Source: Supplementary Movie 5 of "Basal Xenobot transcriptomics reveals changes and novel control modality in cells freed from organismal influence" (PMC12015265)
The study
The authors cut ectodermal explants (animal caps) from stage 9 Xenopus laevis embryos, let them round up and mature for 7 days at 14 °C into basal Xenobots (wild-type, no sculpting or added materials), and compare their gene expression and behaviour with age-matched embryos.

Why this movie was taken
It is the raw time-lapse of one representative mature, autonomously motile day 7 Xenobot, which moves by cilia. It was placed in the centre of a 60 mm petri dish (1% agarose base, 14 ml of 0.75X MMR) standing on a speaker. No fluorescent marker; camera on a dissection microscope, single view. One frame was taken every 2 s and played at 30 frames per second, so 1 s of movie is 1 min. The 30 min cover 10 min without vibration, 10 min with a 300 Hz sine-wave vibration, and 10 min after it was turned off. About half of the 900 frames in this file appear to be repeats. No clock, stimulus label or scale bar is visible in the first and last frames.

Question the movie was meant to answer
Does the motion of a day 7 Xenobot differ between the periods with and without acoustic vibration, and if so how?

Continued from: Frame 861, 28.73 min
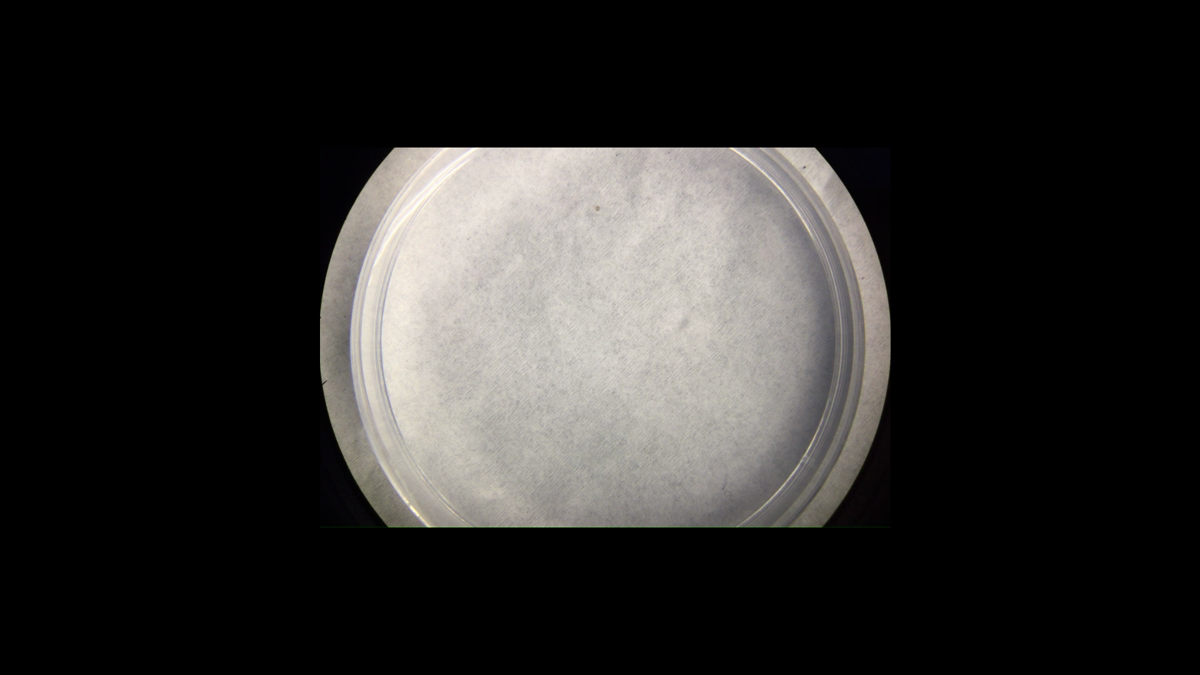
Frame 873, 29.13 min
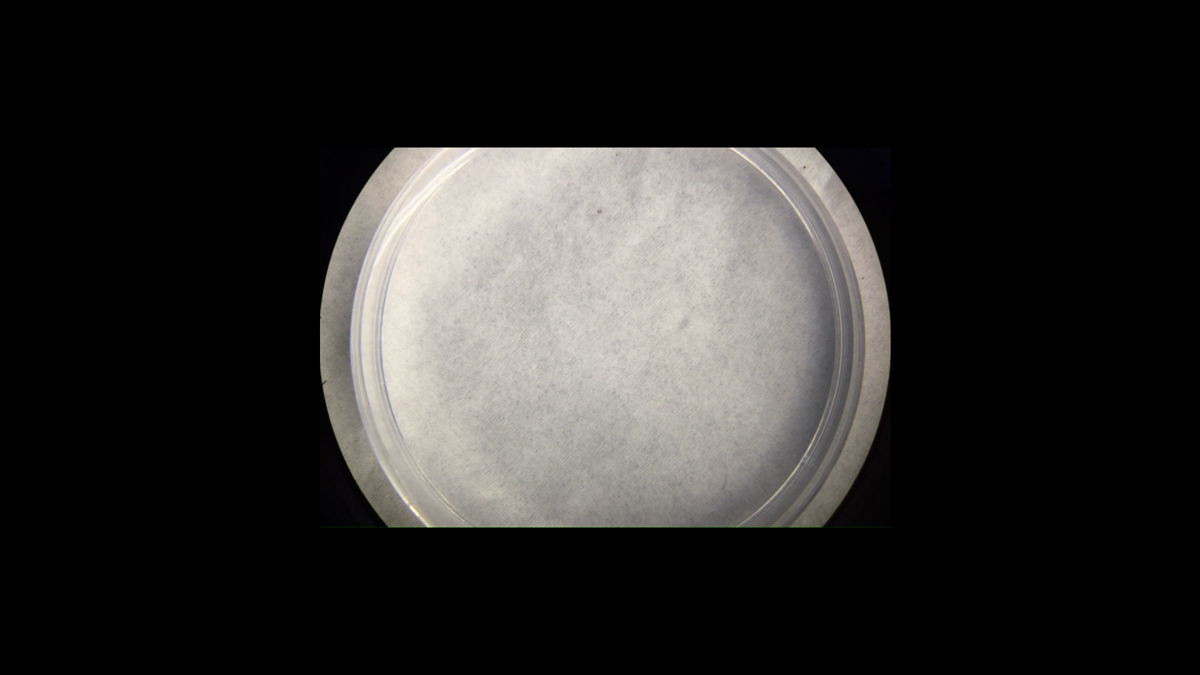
The Xenobot is curling clockwise on the slow side of its loop nine minutes after the sound ended, so its ciliary thrust and torque look much as they did in silence. It ends about 0.4 mm, under one body length, from where it was 24 s earlier, moving at about 18 µm/s without a stop. Its heading swings by about 95°, nearly 4° per second.

That is the silent-period range of speed and turning for this part of the loop, with the same handedness. It comes 2 min after the last slow phase, near 27.0 min, so the loop time is also back to its silent value of about 2.1 min. The wall is still about 10 mm away, too far to steer a body this small. A fixed asymmetry of the ciliated surface therefore remains the simplest explanation for the turning. This supports recovery of turning to baseline by now, though it came minutes after the sound ended.

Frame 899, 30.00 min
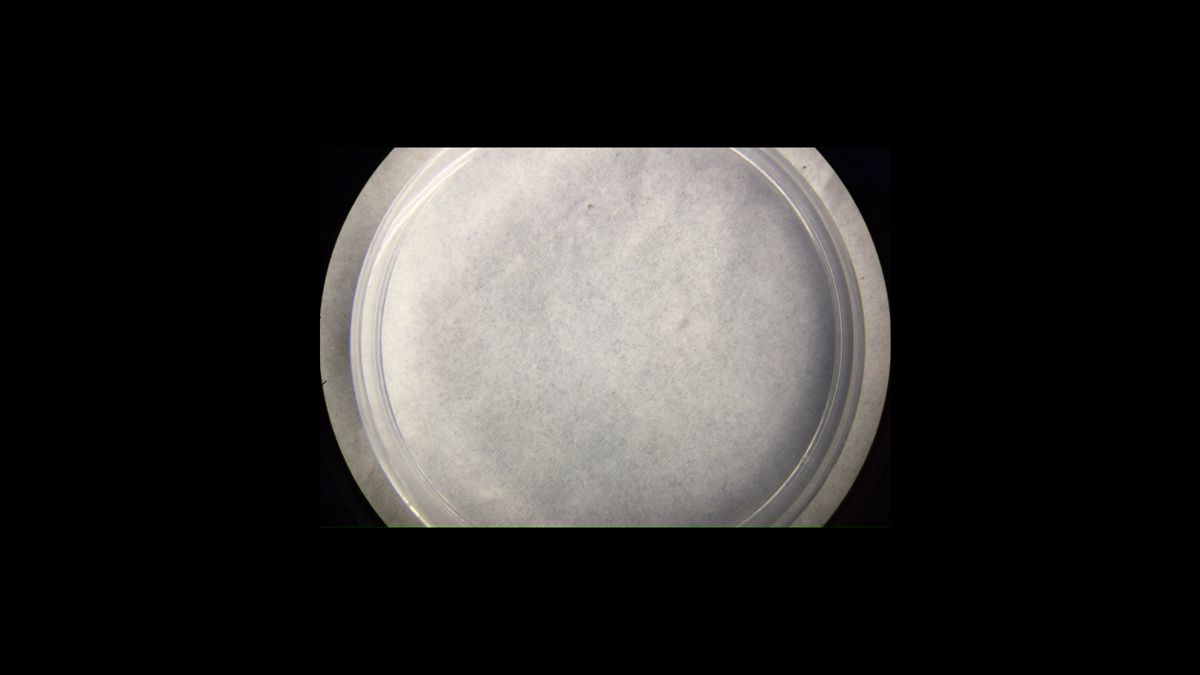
The Xenobot completes another small clockwise loop and ends the recording on its fast side, so its ciliated surface is still supplying thrust with the same built-in torque. It travels about 1.6 mm in 52 s, near 30 µm/s and reaching about 35, with no stop. Its heading swings by about 160°, some 3° per second, and the loop is less than 1 mm across, as in silence.

Turning has therefore recovered, but speed is slightly above its old level: the fast side reaches about 35 µm/s against 28 before the sound, and the mean for the last 10 min is about 25 against 21. Some of that may be spontaneous.

For this one Xenobot and one exposure, motion under vibration differed from silence: faster, straighter and carried across the dish, with loops returning afterwards. Most of the difference is a translation near 20 µm/s that for eight minutes kept its direction whichever way the body pointed, which favours flow; slower turning that outlasted the sound points to the body as well. Tracer beads, or a Xenobot with immobilised cilia, would separate these.

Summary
The Xenobot is a roughly half-millimetre ball of frog ectoderm. By the background it swims with cilia, here probably on multiciliated cells powered by dynein and fuelled by maternal yolk. Neither cilia nor cells are resolved, so its path, and the slow rotation of its paler trailing side, report their combined thrust and torque. Continuous movement at this low Reynolds number means the propulsion is constantly renewed.

Before vibration (0-10 min) it made nearly five clockwise loops, each about 2.1 min long and about 1 mm across. Its mean speed was 21 µm/s, rising to 28 and falling to 14 once per loop, as for steady circling plus a drift of about 5 µm/s. Under vibration (10-20 min) its path opened within half a minute. It reached 39 µm/s by 10.6 min, nearly halted at 12.9 and 15.5 min, then ran at about 38 µm/s with little turning until 19.98 min. Within about 20 s of sound-off it slowed to about 27 µm/s. Loops returned, but turning stayed slower, about 1.9° per second against nearly 3, until about 26.5 min. A lasting imbalance of ciliary thrust best explains the handedness.

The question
Yes, the motion differs: under vibration this Xenobot travelled faster (31 µm/s on average, against 21 before and 25 after), its path turned far less, and the change was largely reversible. Its net advance was about 14 mm under vibration but only about 2.8 mm in each silent period. The clearest contrast is the loop ending at 9.96 min against the run ending at 19.98 min.

Most of the change until about 18 min is an added translation of about 20 µm/s in one fixed direction in the dish, while the body went on rotating clockwise beneath it; both near-halts came when the body pointed against that direction. This favours passive carriage by flow over faster cilia. Against it, the day 1 Xenobot, hardly moving at all in the same test, stayed within about 20 µm throughout the vibration, though it may simply have rested on the agarose. From about 18 min the drift turned or the body's own thrust rose; the movie cannot say which.

The movie answers whether motion differed clearly for this individual, but only partly in general: it shows one body and one exposure, with no flow markers.

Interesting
1. The body kept rotating clockwise throughout, even at 12.9 min when its track bent briefly anticlockwise. This could mean that ciliary asymmetry is fixed during development. I am confident of the handedness, less of the cause. Mapping ciliated cells and beat direction in clockwise and anticlockwise bodies would test it.

2. The body's turning fell to about half its silent rate under vibration and took about six minutes to recover, though the extra speed vanished in seconds. Flow should not outlast the sound, so ciliary beat, perhaps through calcium, or a changed tilt may be involved. My confidence is moderate for the slowing and low for the cause. Calcium imaging and high-speed imaging of cilia, with an immobilised-cilia control, would separate these.

3. The translation under vibration began in nearly the same direction as the weak silent drift, about four times stronger. Vibration may lift the body off the agarose into medium that is already moving, or drive a flow of its own; a sloping floor or a cue such as light could also set the direction. I am fairly sure of the direction, unsure of the cause. Rotating the dish and light source separately, with beads present, would tell.

